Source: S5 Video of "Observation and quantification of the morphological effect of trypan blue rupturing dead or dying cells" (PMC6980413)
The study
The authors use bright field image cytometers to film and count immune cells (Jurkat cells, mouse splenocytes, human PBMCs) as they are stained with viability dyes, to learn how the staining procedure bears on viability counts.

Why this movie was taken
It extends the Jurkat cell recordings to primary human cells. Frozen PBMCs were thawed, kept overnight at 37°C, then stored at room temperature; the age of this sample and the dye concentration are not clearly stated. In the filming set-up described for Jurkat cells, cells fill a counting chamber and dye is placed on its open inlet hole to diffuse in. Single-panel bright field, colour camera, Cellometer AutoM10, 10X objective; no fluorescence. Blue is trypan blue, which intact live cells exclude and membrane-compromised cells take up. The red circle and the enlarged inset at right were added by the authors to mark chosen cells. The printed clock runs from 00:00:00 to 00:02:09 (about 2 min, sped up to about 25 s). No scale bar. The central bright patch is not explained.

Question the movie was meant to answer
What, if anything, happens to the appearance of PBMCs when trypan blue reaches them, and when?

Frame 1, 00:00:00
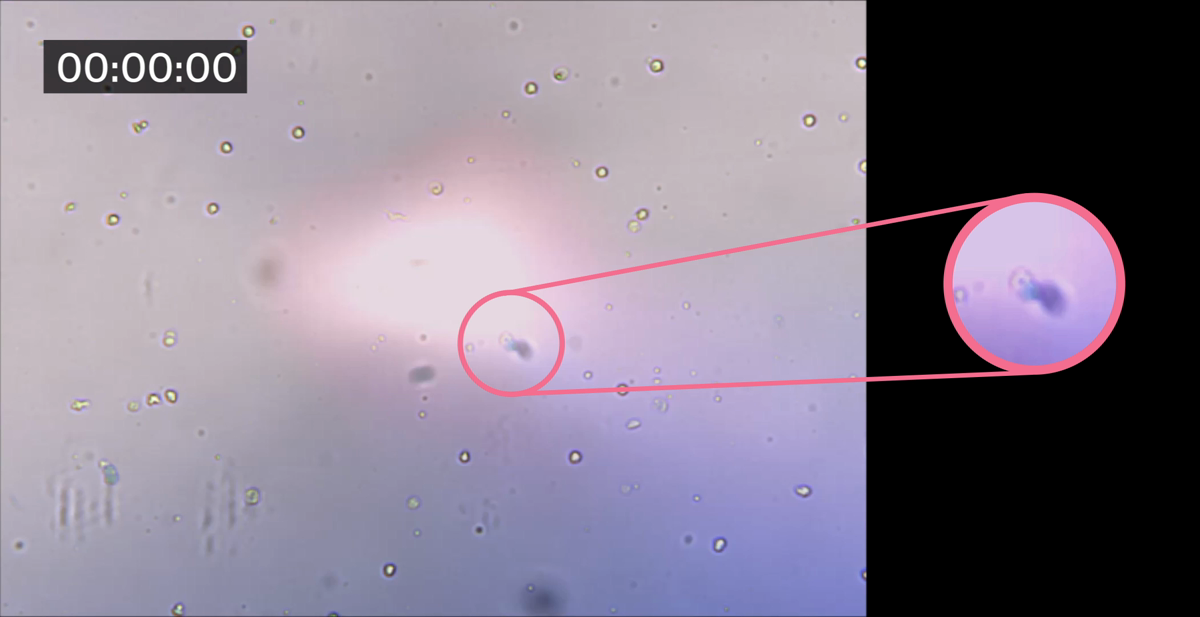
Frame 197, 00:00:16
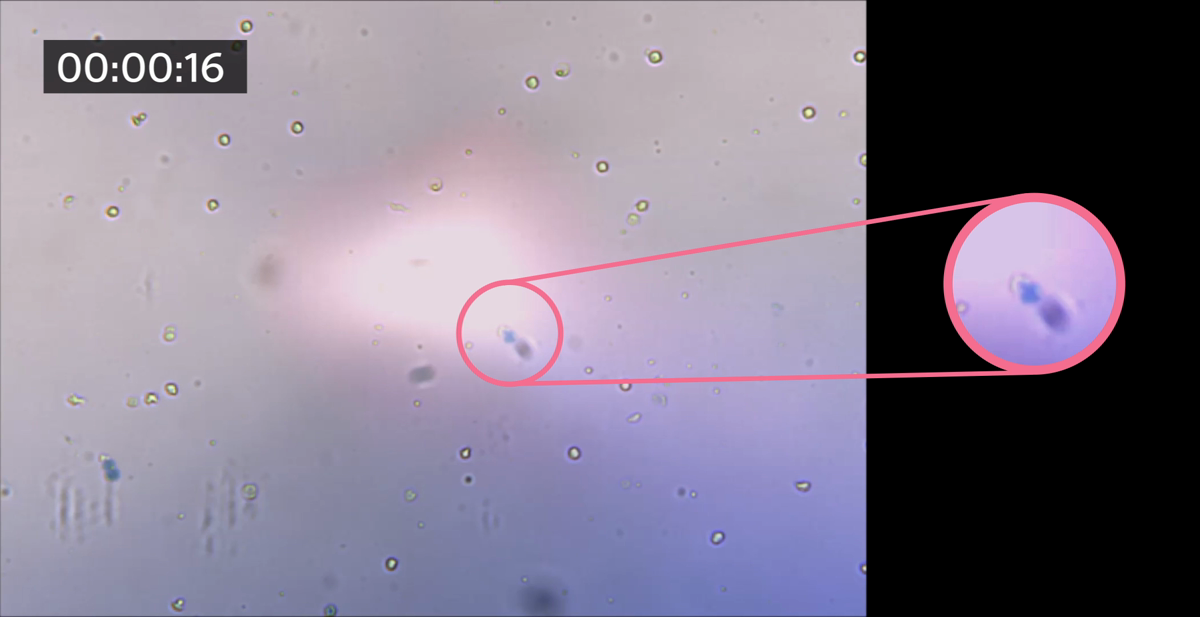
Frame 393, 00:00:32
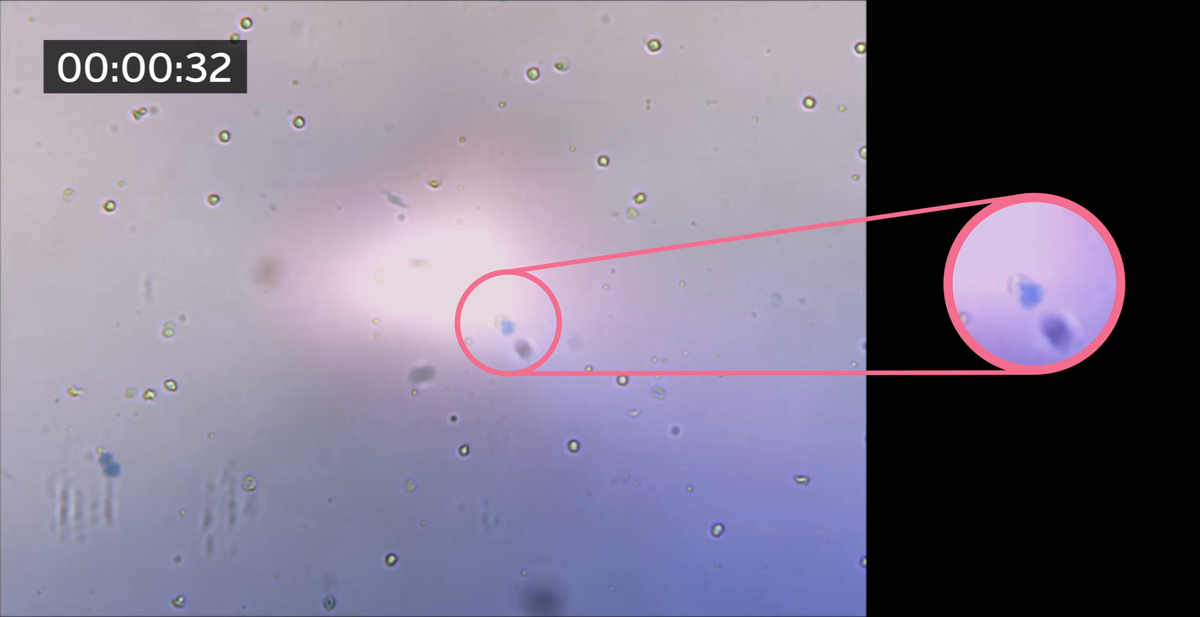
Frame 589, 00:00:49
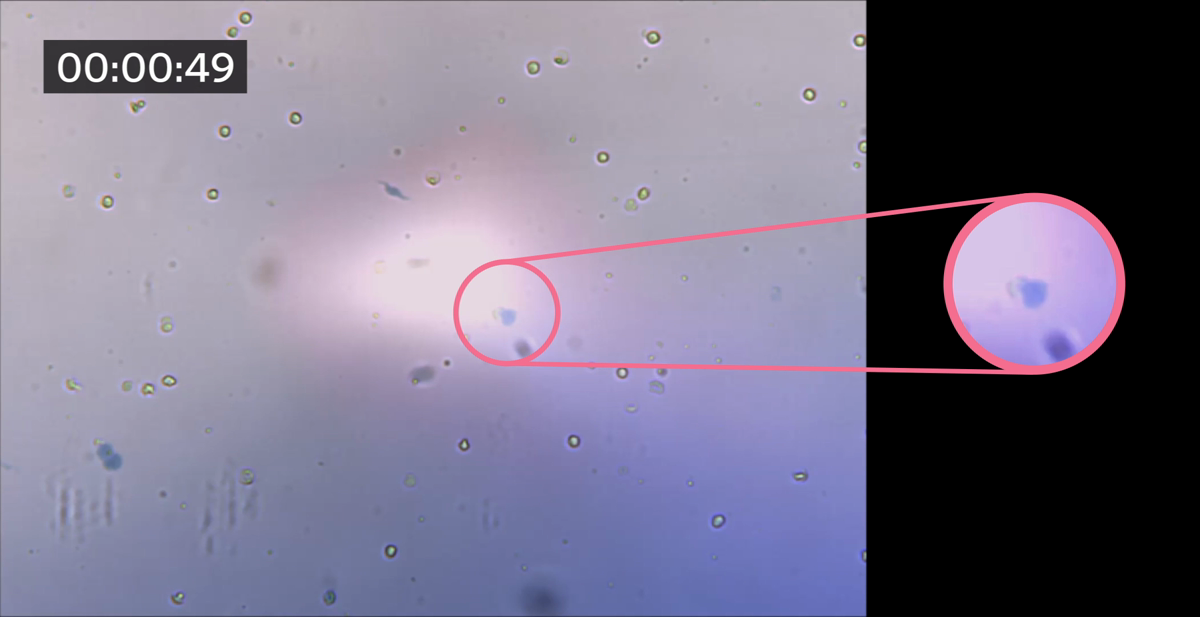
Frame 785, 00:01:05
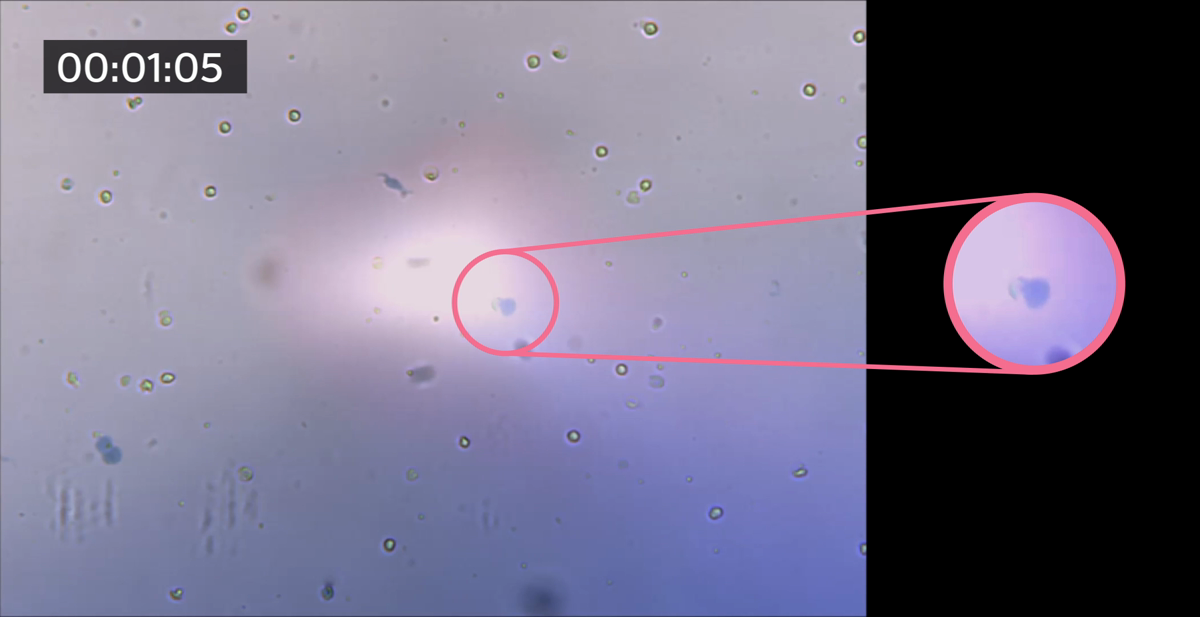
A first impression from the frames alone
Stain builds up on one side of a pale rimmed body that itself never stains. Seen: at 00:00:00 a faint stained spot lies against one side of a pale ring. The spot darkens and expands while the ring stays pale and becomes a crescent at its edge. They move as a unit throughout. Inference: this may be one dead cell whose protein or nucleus lies outside an emptied membrane, with contents leaving through one local breach. A leaky cell full of protein should stain throughout, so the unstained ring is either emptied or still sealed. A stained dead cell stuck to an intact cell or bleb would look similar.

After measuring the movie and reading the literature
Dye-bursting blood cell leaves a pale crescent
In one human blood cell meeting trypan blue, a blue body swells out beside a pale rim that shrinks to a crescent, and sister movies of Jurkat cells show single dying cells ending the same way, which fits the rupture the authors already describe.

What could not be tested comes first. This movie has one such object, begins after staining has started, and carries no membrane or DNA label. It cannot by itself separate one cell from two, or show a breach.

What is seen is largely as reported. At frame 1 a pale ring about 14 px wide has a blue spot at its edge. The blue grows from 160 to about 250 px in area while the ring thins to a crescent, and the pair drifts and turns as one body. Two corrections matter. The blue darkens for only 10-15 seconds, then pales as it spreads (mean optical density 0.104 to about 0.068). And late on, a faint blue tail reaches into the crescent, so only the rim stays unstained. Whether total dye is conserved is unclear: optical density says roughly yes, raw counts say it falls.

The sister movies supply the missing beginning, in Jurkat cells. Of 7 S2 cells picked for a clear end state and tracked back, 6 begin as one pale cell in which blue appears; 5 of 7 also end as a blue disc with a one-sided crescent, and one of these has a small pale body beside it. Scoring every clean blue body, a one-sided remnant is present in 16 of 23 in S2 and 9 of 17 in S3; 5 in each have none, and 2 in S2 are two-sided. So the pattern is common, not universal. In S5 itself two other stained discs lack it. None of 4 heat-killed cells followed in S6 forms a crescent, though their measured diameters rise somewhat as stain contrast rises. Propidium iodide alone gives no such change.

Optics were the main artefact. In one S2 frame crescents lie on all sides, which shading cannot produce. An automatic rim score failed its control on heat-killed cells and was dropped.

The best reading for S5 is one dying cell rupturing off-centre, about 80%; a stuck second cell or bleb remains possible. That the blue body is a swollen nucleus is only slightly favoured (55%), from DNA stain overlapping two diffuse Jurkat objects in Fig 3. The authors instead invoke dye on cytoplasmic protein.

The source paper already reports the rupture, the membrane-like remnant and this very object in S3 Fig. What is left is geometry and its frequency. "Bubbling death" is a distant relative in which the bubble precedes dye entry. The finding is real but mostly a finer description of a published result.

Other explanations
1. Stained dead cell stuck to an intact cell: about 10%. For: ring near whole-cell size at frame 1, pale throughout, blue already at its edge; S5 start unseen. Against: the ring collapses to a crescent as blue grows while an unstained neighbour stays round for most of the movie (n=1 neighbour); 6 of 7 tracked S2 cells start as one cell.
2. Stained cell plus sealed bleb or debris: about 10%. For: S5 doublet has a bright body at one end; S2 cell D has a pale body beside it. Against: the S2 clean cases C, E, F, G. S5 alone cannot exclude it.
3. Shading or colour fringing making a false crescent: under 5% as the whole cause. Against: crescents on all sides in one S2 frame; the rim turns 130 deg while the direction to the bright patch turns 57 deg, about 50 deg apart at the start. For: the two turn the same way, and an automatic rim score fired on S6 cells, 3 of 4, at nearly one angle, and gave a leftward bias in S2 (R=0.62, p about 0.015; 11 of 25). That score is not used.
4. Ring sealed against dye within the same cell: about 5%, as an alternative account of the pale rim; the late blue tail in the crescent weighs against it.
5. Within the one-cell reading, blue body is cytosolic protein, not nucleus: about 45%. The authors' own idea is dye on cytoplasmic proteins drawing in water.

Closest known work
Nearest: PMC6980413 (source, opened, read in full). Same: this object, rupture on dye contact, membrane-like bright remnant, DNA-positive diffuse bodies. Left as new: only the off-centre geometry, its count (16 of 23 in S2, 9 of 17 in S3), and the darken-then-pale time course.
PMC4480731 (opened, keyword passages): UV/cold-shock "bubbling death", one bubble leaving the nucleus through one hole. Similar one-sided exit; differs in cause, in being a clear gas bubble, and in coming before trypan blue or PI uptake.
PMC8769294 (opened, keyword passages): absorbance measure of trypan blue per cell; cites the source paper; no off-centre rupture in those passages.
PMC3167804 (abstract only): dye enters viable cells through toxin pores.

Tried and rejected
Automatic rim direction in S2, S3, S6: rejected, as it fired on heat-killed cells at one angle (colour fringing); replaced by scoring every clean tile by eye, unblinded. First rim-angle estimate too noisy; replaced. Constant dye total: supported only roughly by OD and contradicted by raw counts, so not claimed. Heat-killed control: 6 stained cells attempted, 2 lost in tracking (cells 5 and 6). Of the 4 kept, none forms a crescent; threshold diameters rise 20.4->25.9, 22.5->26.6 and 24.1->25.8 px, and cell 1 is spoiled by the clock box. The threshold grows with stain contrast and early tiles are off-centre, so "no swelling at all" is not shown here; the paper gives under 1 um. Illumination-facing crescent: tested and not favoured. Searches on nuclear extrusion and rupture gave no closer paper.

